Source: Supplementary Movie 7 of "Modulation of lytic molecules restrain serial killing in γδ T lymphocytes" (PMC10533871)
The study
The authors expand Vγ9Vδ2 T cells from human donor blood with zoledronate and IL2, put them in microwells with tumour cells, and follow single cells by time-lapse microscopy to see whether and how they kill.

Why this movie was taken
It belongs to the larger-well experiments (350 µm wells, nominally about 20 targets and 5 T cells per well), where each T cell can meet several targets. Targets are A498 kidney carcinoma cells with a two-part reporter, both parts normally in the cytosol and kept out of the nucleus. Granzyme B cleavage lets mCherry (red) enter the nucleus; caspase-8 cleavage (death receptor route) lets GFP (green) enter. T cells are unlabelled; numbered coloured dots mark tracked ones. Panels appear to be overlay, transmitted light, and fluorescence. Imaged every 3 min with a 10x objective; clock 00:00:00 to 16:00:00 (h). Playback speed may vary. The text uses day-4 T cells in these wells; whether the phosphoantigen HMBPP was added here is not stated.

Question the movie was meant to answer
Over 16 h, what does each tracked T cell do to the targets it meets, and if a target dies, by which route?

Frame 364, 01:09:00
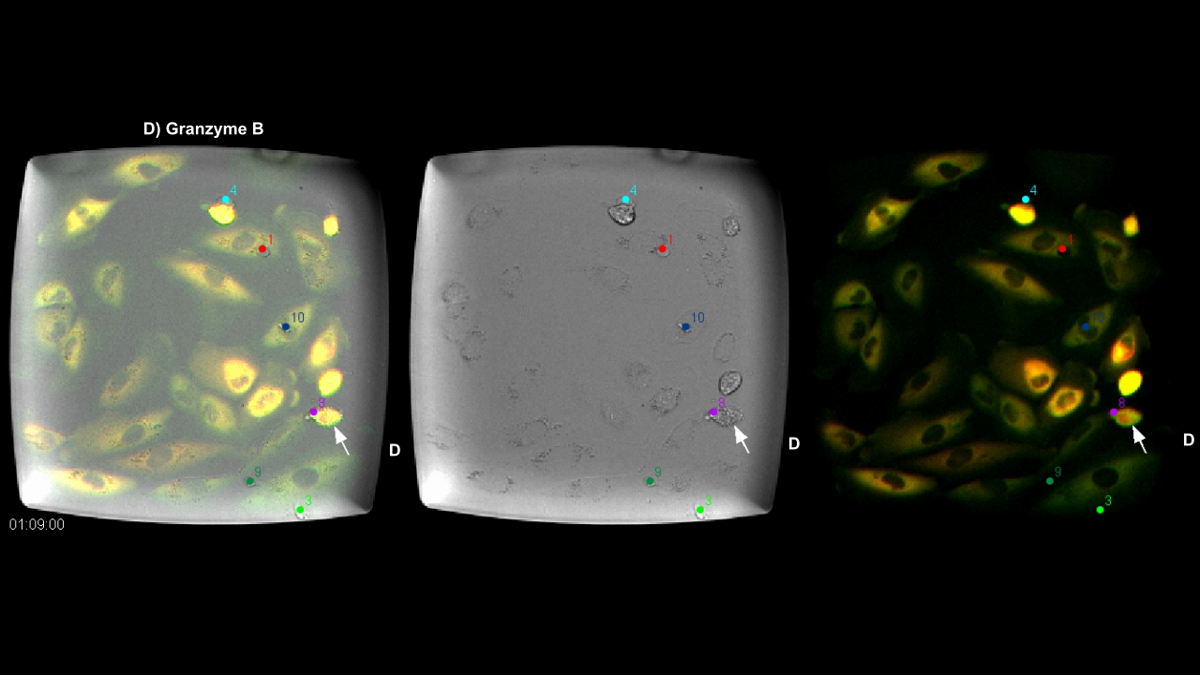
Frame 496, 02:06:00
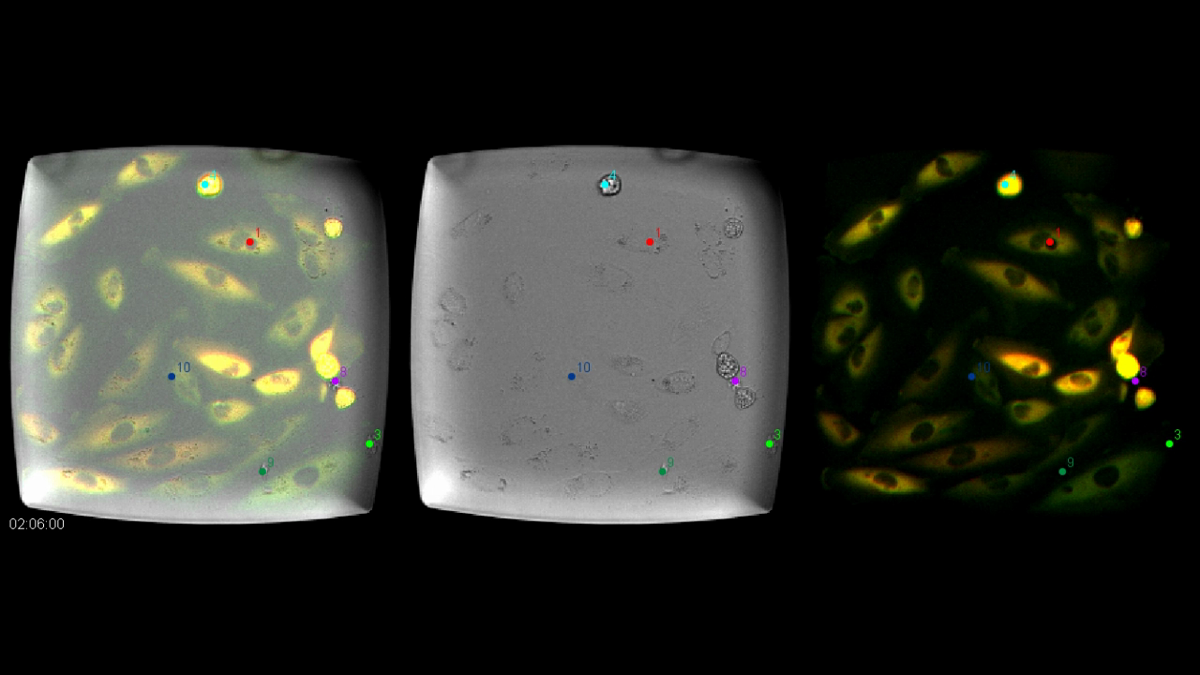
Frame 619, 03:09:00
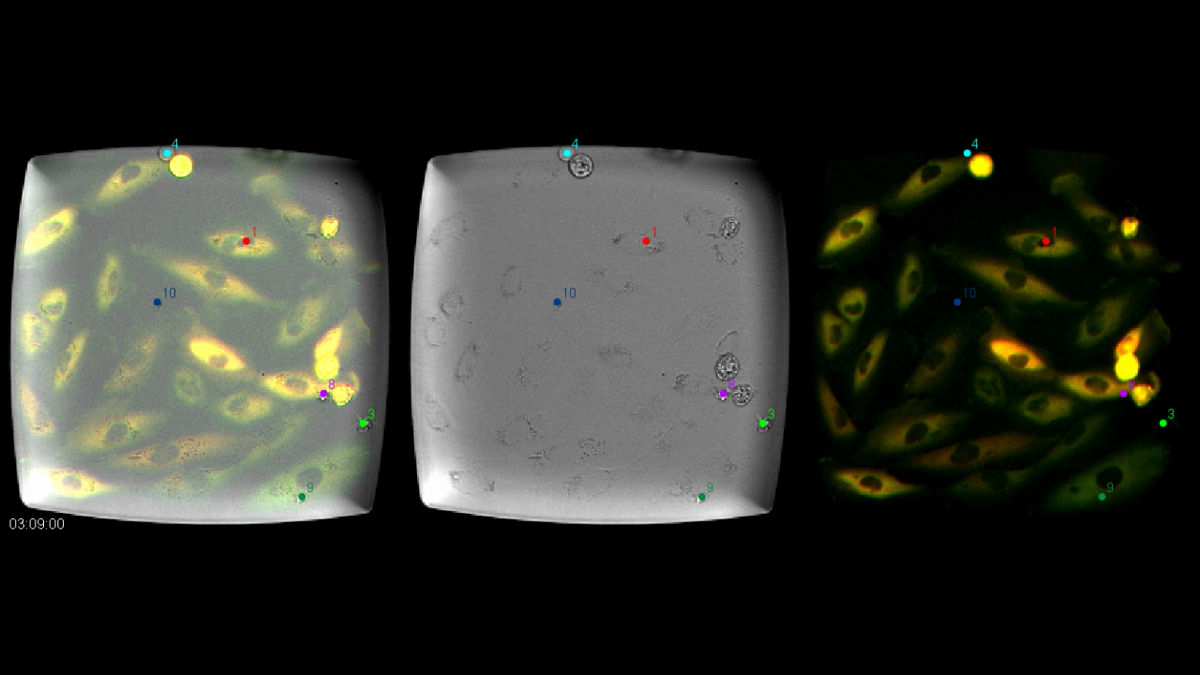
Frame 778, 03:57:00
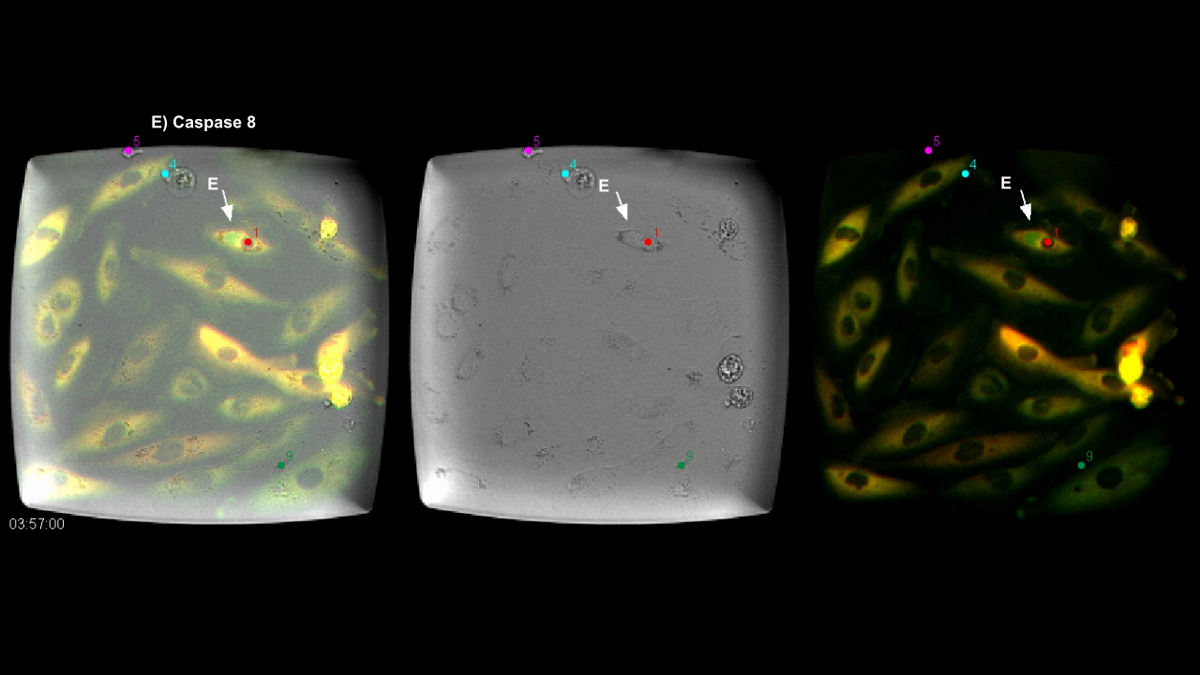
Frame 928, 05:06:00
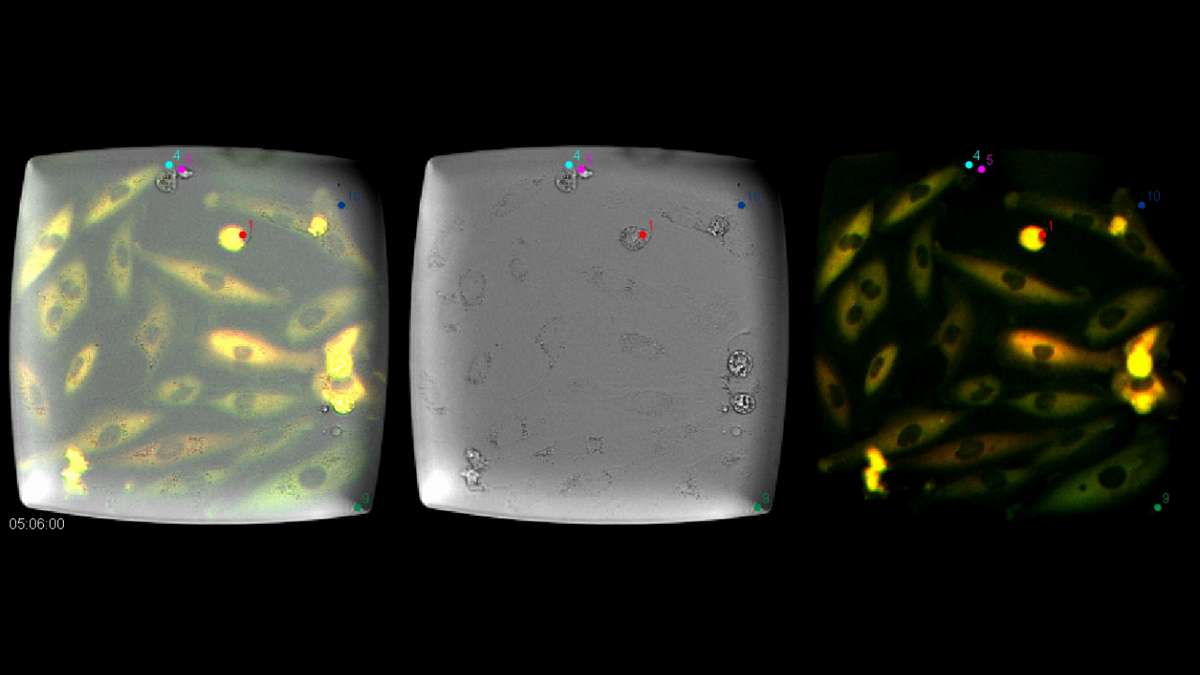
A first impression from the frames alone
Two neighbouring T cells die almost together, one a double killer and one with no recorded kill. Seen: at 03:21 T cells 3, 8 and 9 lie within a few cell widths of one another. The notes report 3 and 8 both blebbing and becoming immobile round bodies by 03:24 to 03:30, and their track marks are gone at 03:30. T cell 3 had already stayed at the nearby wall from about 02:06 to 03:09. Near-simultaneous deaths in adjacent cells with different histories suggest a shared local cause. Inference: fratricide or activation-induced death through FasL or TRAIL, with T cell 9 or either victim as source, or a toxic corpse environment. Killing exhaustion alone would not explain T cell 3. Coincidence in fragile expanded cells remains possible.

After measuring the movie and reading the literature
Two neighbouring killer T cells die minutes apart
Two of the six T cells first tracked in this well turned into still, round bodies within minutes of each other, beside the same dead tumour cell but without visible contact between T cells, and one such pair cannot tell a shared cause from chance.

What cannot be settled comes first. The T cells carry no death reporter, and this is one pair in one well, so neither the cause nor clustering can be tested here.

The event itself is real. Two of six originally tracked T cells die: number 8, credited with two granzyme B kills, and number 3, with none. T3 is lobed and active at 03:21 and a pale, blebbed sphere at 03:24; it then stays a single still body, so it did not divide. T8, lodged against its second corpse since 01:12, ends as a small round remnant visible from 03:30. The other four keep their labels to the end.

The timing is less exact than it looks. Labels end 6 min apart, but movement around T8 had already dropped by 03:09-03:18, so T8 may have failed up to a quarter of an hour before T3. The same measure did not detect T3's death at all.

The first reader offered fratricide, activation-induced death or a toxic corpse as the shared cause. Contact fratricide is the weakest. From 01:15 to 03:21 the centres of T3 and T8 stayed at least 38 um apart, and those of T3 and T9 at least 37 um. A variance map shows no unlabelled cell crawling between them. In the authors' own fratricide movie, the two cells touch for a long time first. A contact shorter than 3 min, or through a fine protrusion, would be missed, and my edge-to-edge measurement failed.

A local signal remains possible. By eye, T3's body at 03:24 lies within about 5-10 um of the corpse that T8 touches, so both victims were the T cells nearest to it. Against this, T9 passed close by and lived, and live tumour cells around that corpse kept intact nuclei for five hours, though they may be less sensitive.

Chance is my leading answer, at about 65%. Two deaths within 15 min are expected 3% of the time over 16 h and 8-12% in a 4-6 h early window; the pair was chosen after the fact, and T cells collect near walls and targets.

The figures viewed plot target deaths, not T cell deaths, and the legend omits both. Death of effector cells within hours is known from CAR T cells in nanowells. What is left as new is only the coincidence, which needs death times from many wells.

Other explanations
1. Shared local cause without contact (soluble FasL/TRAIL, leaked granzyme or perforin, corpse products), about 20%. For: proximity in time and space, both near corpse D; granzyme B particles outside T cells (Fig. 5k) and FasL/TRAIL on T cells (Fig. 4g). Against: T9 and adjacent live targets survive; T1 and T4/5 stay beside other corpses for hours and survive. Target cells may be less sensitive than T cells, so this is weak evidence.
2. T8 already dying much earlier (from about 02:30), so the deaths are not simultaneous, about 8%. For: fragment-like look and falling activity. Against: strong shape changes until 03:06.
3. Contact fratricide, about 5%. For: authors report it with HMBPP. Against: no contact seen; Movie 6B shows prolonged touching first. A contact under 3 min, or a thin protrusion below 10x resolution, cannot be excluded.
4. Imaging artefact, under 2%: steady background, remnants persist for hours.

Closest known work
Nearest opened: PMC4288473 (meeting abstract): CAR T cells in nanowells; killer apoptosis in 50% of single-target and 28% of serial killers, at mean 256 and 396 min. Same: effector cells die hours into the assay (T8 at about 200 min). Differs: CAR T cells, B-cell targets, no pairing; T3 had no recorded kill.
PMC10533871 (source, opened): fratricide by contact under HMBPP without targets. Differs: here targets are present and no contact is seen.
PMC4820656 (opened): NK microwell screening; no match for the effector-death terms searched.
PMC10869718 and PMC5037862 (abstracts only): CTL resistance to perforin autolysis; Fas/FasL activation-induced death.
Left as new: only the coincidence of two gamma-delta T cell deaths near one corpse. My searches did not find it reported, but they reach only titles and abstracts of open papers.

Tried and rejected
Motion as a death clock for T3: failed (flat; wall shadow and label). Edge-gap segmentation: failed, not used. Focus or splice artefact: rejected, steady background. T9 as contact killer: not seen; nearest 37 um at 02:33-02:36, 48 min before T3's death. Hidden unlabelled T cell: none in the variance map, labels masked. Division of T3: rejected, one immobile sphere. Clustering test: not possible with two deaths in one well.

